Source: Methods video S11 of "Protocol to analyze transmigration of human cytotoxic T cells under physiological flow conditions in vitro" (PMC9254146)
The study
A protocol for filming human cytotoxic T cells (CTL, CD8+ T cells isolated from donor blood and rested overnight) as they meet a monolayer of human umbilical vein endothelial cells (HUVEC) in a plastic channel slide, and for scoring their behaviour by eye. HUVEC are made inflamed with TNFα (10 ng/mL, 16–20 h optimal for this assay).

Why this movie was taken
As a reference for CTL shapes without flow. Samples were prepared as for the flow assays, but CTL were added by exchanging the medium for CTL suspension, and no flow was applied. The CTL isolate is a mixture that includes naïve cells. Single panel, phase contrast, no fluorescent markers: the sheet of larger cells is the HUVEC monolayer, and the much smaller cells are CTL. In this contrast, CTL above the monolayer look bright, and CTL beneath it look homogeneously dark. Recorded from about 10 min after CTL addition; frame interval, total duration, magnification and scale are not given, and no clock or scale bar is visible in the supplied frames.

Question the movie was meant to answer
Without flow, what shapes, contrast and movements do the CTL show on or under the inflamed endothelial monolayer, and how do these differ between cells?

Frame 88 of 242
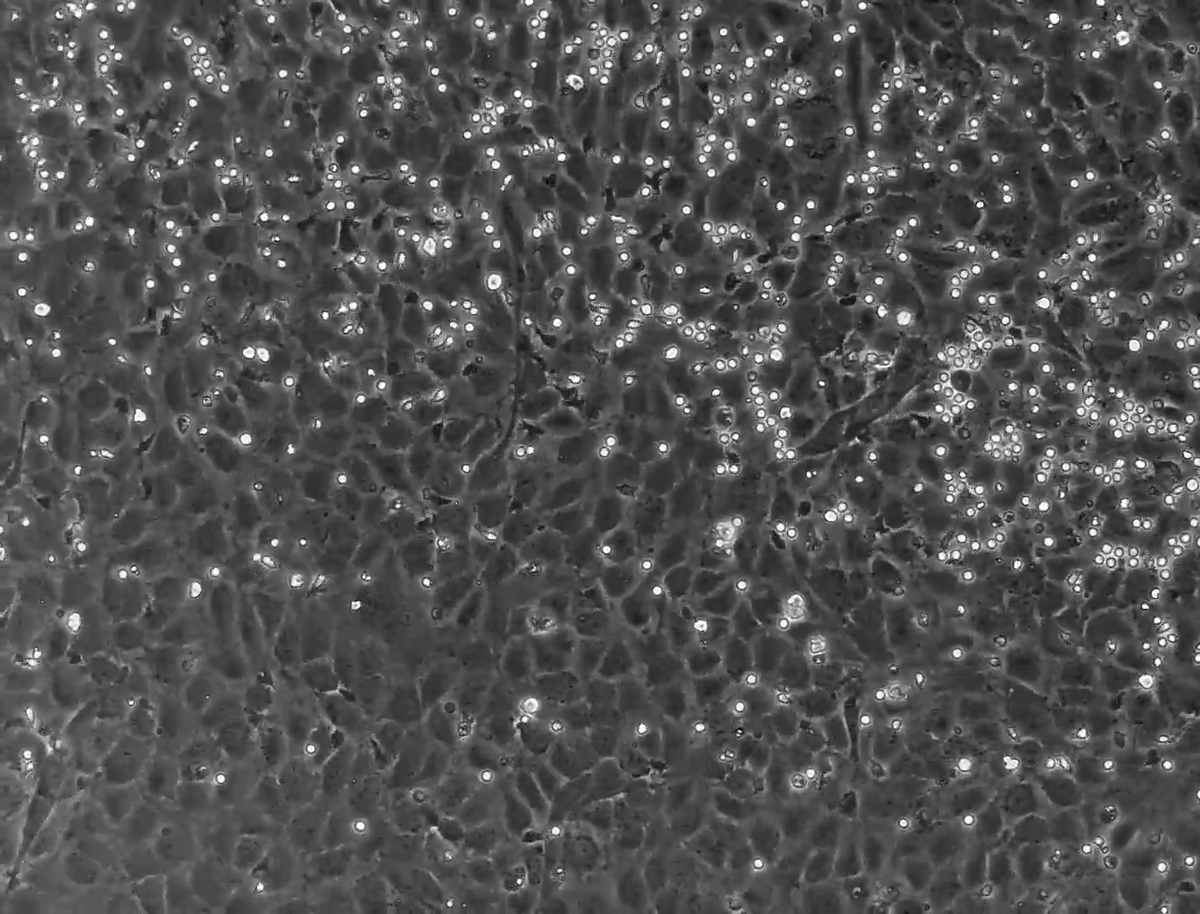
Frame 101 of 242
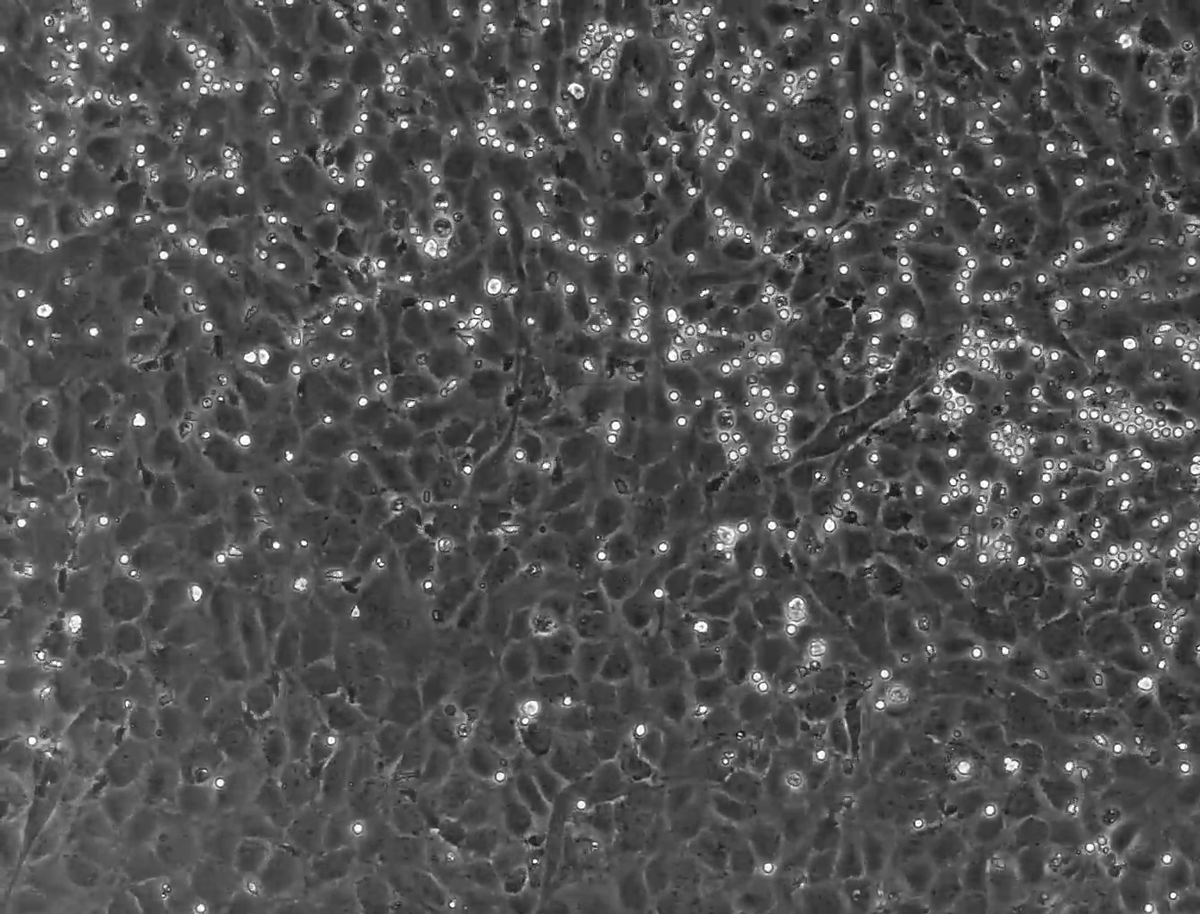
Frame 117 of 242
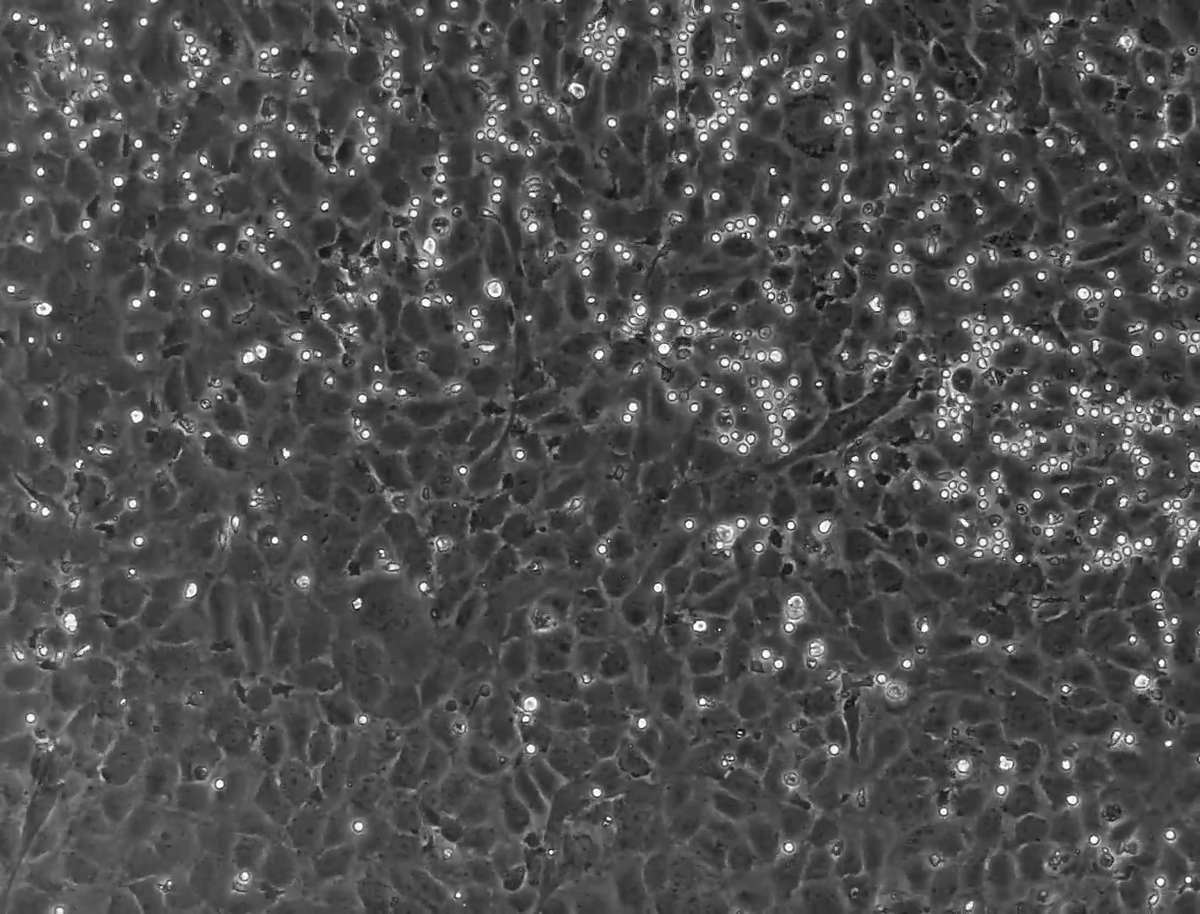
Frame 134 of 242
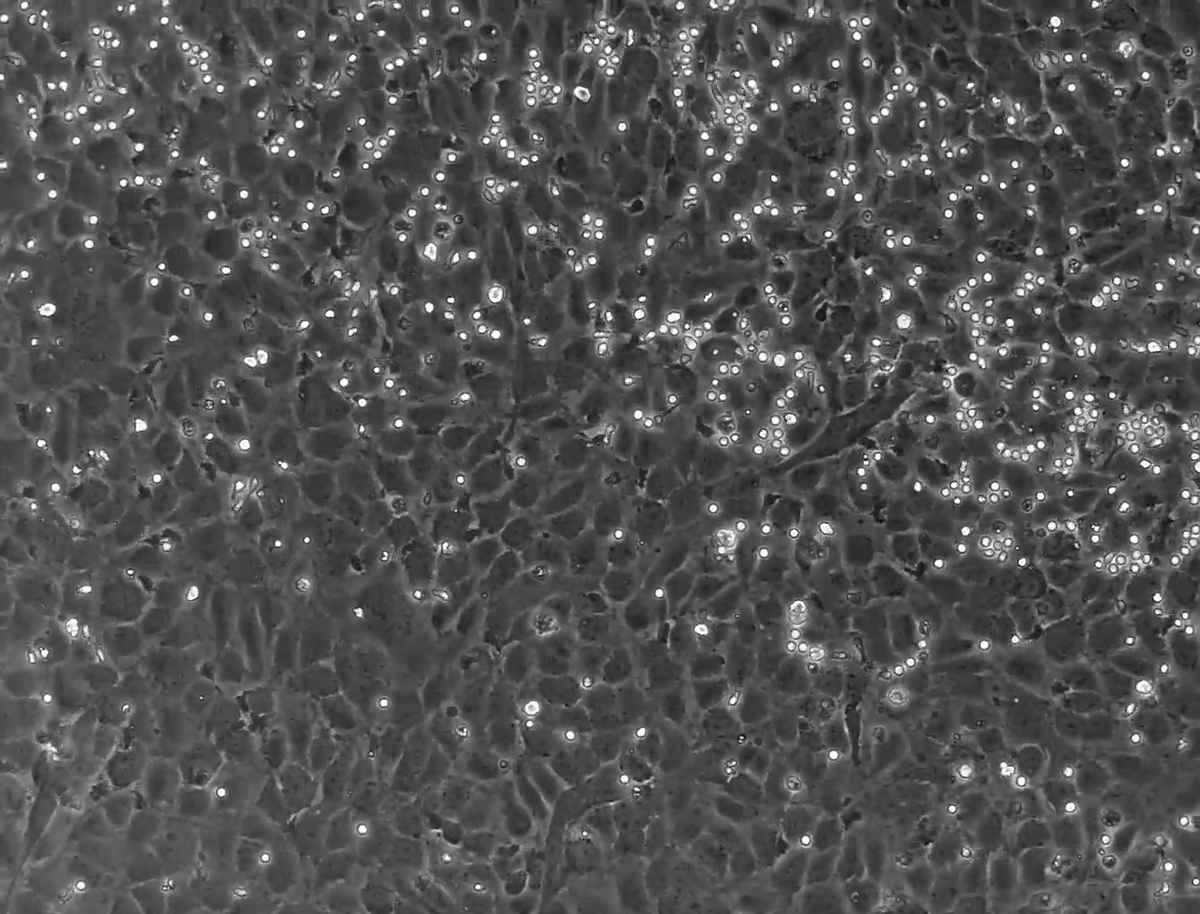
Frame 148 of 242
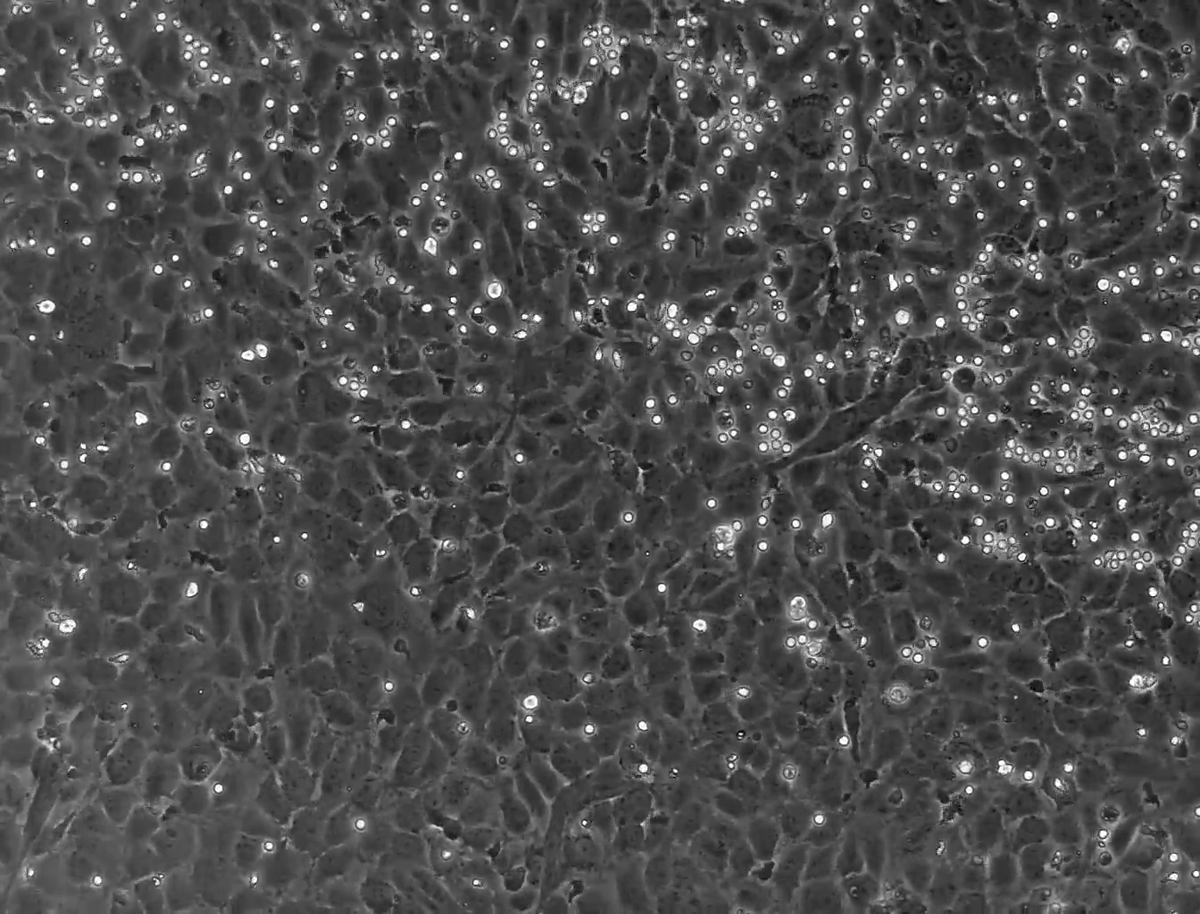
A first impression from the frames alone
Some CTL seem to go dark, bright and dark again at one border, as if a crossing were aborted or reversed and then retried. Frames: at two places a dark profile is followed by a compact bright CTL and then by a dark body. In the second case the notes follow this as one cell. Knowledge: dark phase contrast is the protocol's sign of a CTL beneath the sheet, and leukocytes can probe or return through endothelium. Inference: the cells may insert part of the body, withdraw and re-enter, or may flatten above the sheet before crossing. Either way, one dark sighting would be a poor endpoint for scoring.

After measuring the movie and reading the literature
One T cell may flip dark, bright, dark
One killer T cell, if it is the same cell throughout, turned dark, reappeared bright about 39 frames later and went dark again at another cell border, but the movie cannot show whether it was ever under the blood-vessel cell layer the first time.

What cannot be tested comes first: there is no depth, no label and no frame interval, so whether any CTL is under the sheet is inferred from contrast alone. The automated census failed, so everything below rests on one cell followed by hand, not blind.

The reader proposed that CTL at two places go dark, bright and dark again, as if a crossing failed and was retried.

At the first place this does not hold: 0 of 3 spots show one cell doing it. A dark CTL slides beneath bright ones, with both visible together; elsewhere a bright CTL flattens briefly beside a dark body that never moves.

At the second place 1 of 3 candidates changes. It crawls flattened and grey, becomes bright and compact at about 171-176, and is evenly dark by 178: mean +8 at frame 170, +35 to +39 at 173-176, -21 at 178. The supposed first dark phase in that window is grey. Crawling, rounding and probably one crossing explain it.

Following this CTL backwards gives something the reader did not describe. A bright CTL seen from 88 is replaced at 109 by a dark body, which moves along borders until 147. At 148 a grey, then bright CTL appears where the dark body vanishes, and this one goes dark at 177-178. If it is one cell, it was dark for about 39 frames, bright or grey for about 29, then dark again.

Was it under the sheet first? The paper says flattened CTL can turn dark and later bright, very rarely in controls, and that transmigrated CTL do not resurface. A CTL in the anti-ICAM-1 movie makes the same cycle without crossing, by the authors' account. For a return, the dark body at 136-147 is compact and matches definite dark CTL. Against it, bright readings interrupt the dark phase at 113, 115 and 130, and endothelium alone can read -15. Identity is weak at 108-109, with a second dark CTL close by, and at 147-152, with mottled frames and a dark patch that persists under a neighbour.

I rate flattening on top about 45%, mistaken identity about 28%, true return about 22%. Return by this contrast change is already reported for monocytes on TNF-alpha-treated HUVEC.

The warning that one dark sighting is a poor endpoint is sound but already printed. What is left is one unproven candidate exception to the no-resurfacing statement.

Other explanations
1. Return from beneath and second crossing (about 22%). For: compact border-following dark phase; the bright CTL appears where the dark body vanishes at 147-148; no other mobile CTL visible close by at 145-147. Against: authors state transmigrated CTL do not resurface; bright readings within the dark phase; n = 1, no depth.
2. Different cells joined at 147-152 or 108-109 (about 28%). For: the area at (616,479) under the ring CTL stays dark to 184; mottled frames 149-152; second dark CTL nearby at 103-110. Against: that area already darkened by 140-144 (-13, -16), before the dark body arrived; no source for an extra CTL was seen.
3. Partial insertion and withdrawal (about 5%). Against: long travel while dark does not suit a brief probe at one site.
4. Focus, drift or compression as the whole cause of the contrast change (under 5%, judged separately). Against: neighbours keep their contrast. Compression may add to the mottling at 149-152.
5. Site 1: neighbour mix-up (about 90%), checks.

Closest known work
Nearest: PMC13403075 (opened by passages): monocytes on TNF-alpha-treated or diabetic-serum HUVEC; return from phase-dark to phase-bright/gray is scored as reverse transmigration, faster with TNF-alpha, citing Bradfield et al. for the phase criterion. Same readout and endothelium; differs in cell type and flow, and no second crossing in the passages read. What is left: one unproven candidate in a CD8 T cell.
PMC9254146 (source, opened): same contrast cycle, explained as flattening on top; true resurfacing denied.
PMC5431648 (opened by passages): human T cells show no directional preference across HUVEC in transwells (CD4 effectors by legend); CD8 T cells none across lymphatic lines. Population assay.
PMC5810271 (opened by passages): says long subendothelial crawling may raise reverse transmigration, citing a neutrophil review.
PMC12091226, PMC6527389 and PMC8437435: search hits only, not opened.

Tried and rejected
Site 1 as a single-cell cycle: 0 of 3 spots held. Two other site-2 candidates: the cell at (650,422) stays dark and the bright parts are the endothelial edge; at (600,545) a grey flattened CTL passes a separate dark CTL. Automated census of bright-dark switches: unusable, endothelial shading dominated. First registration script gave no output and was rerun. Literature searches found no direct CD8 single-cell match; the companion Schoppmeyer 2022 paper was not found.

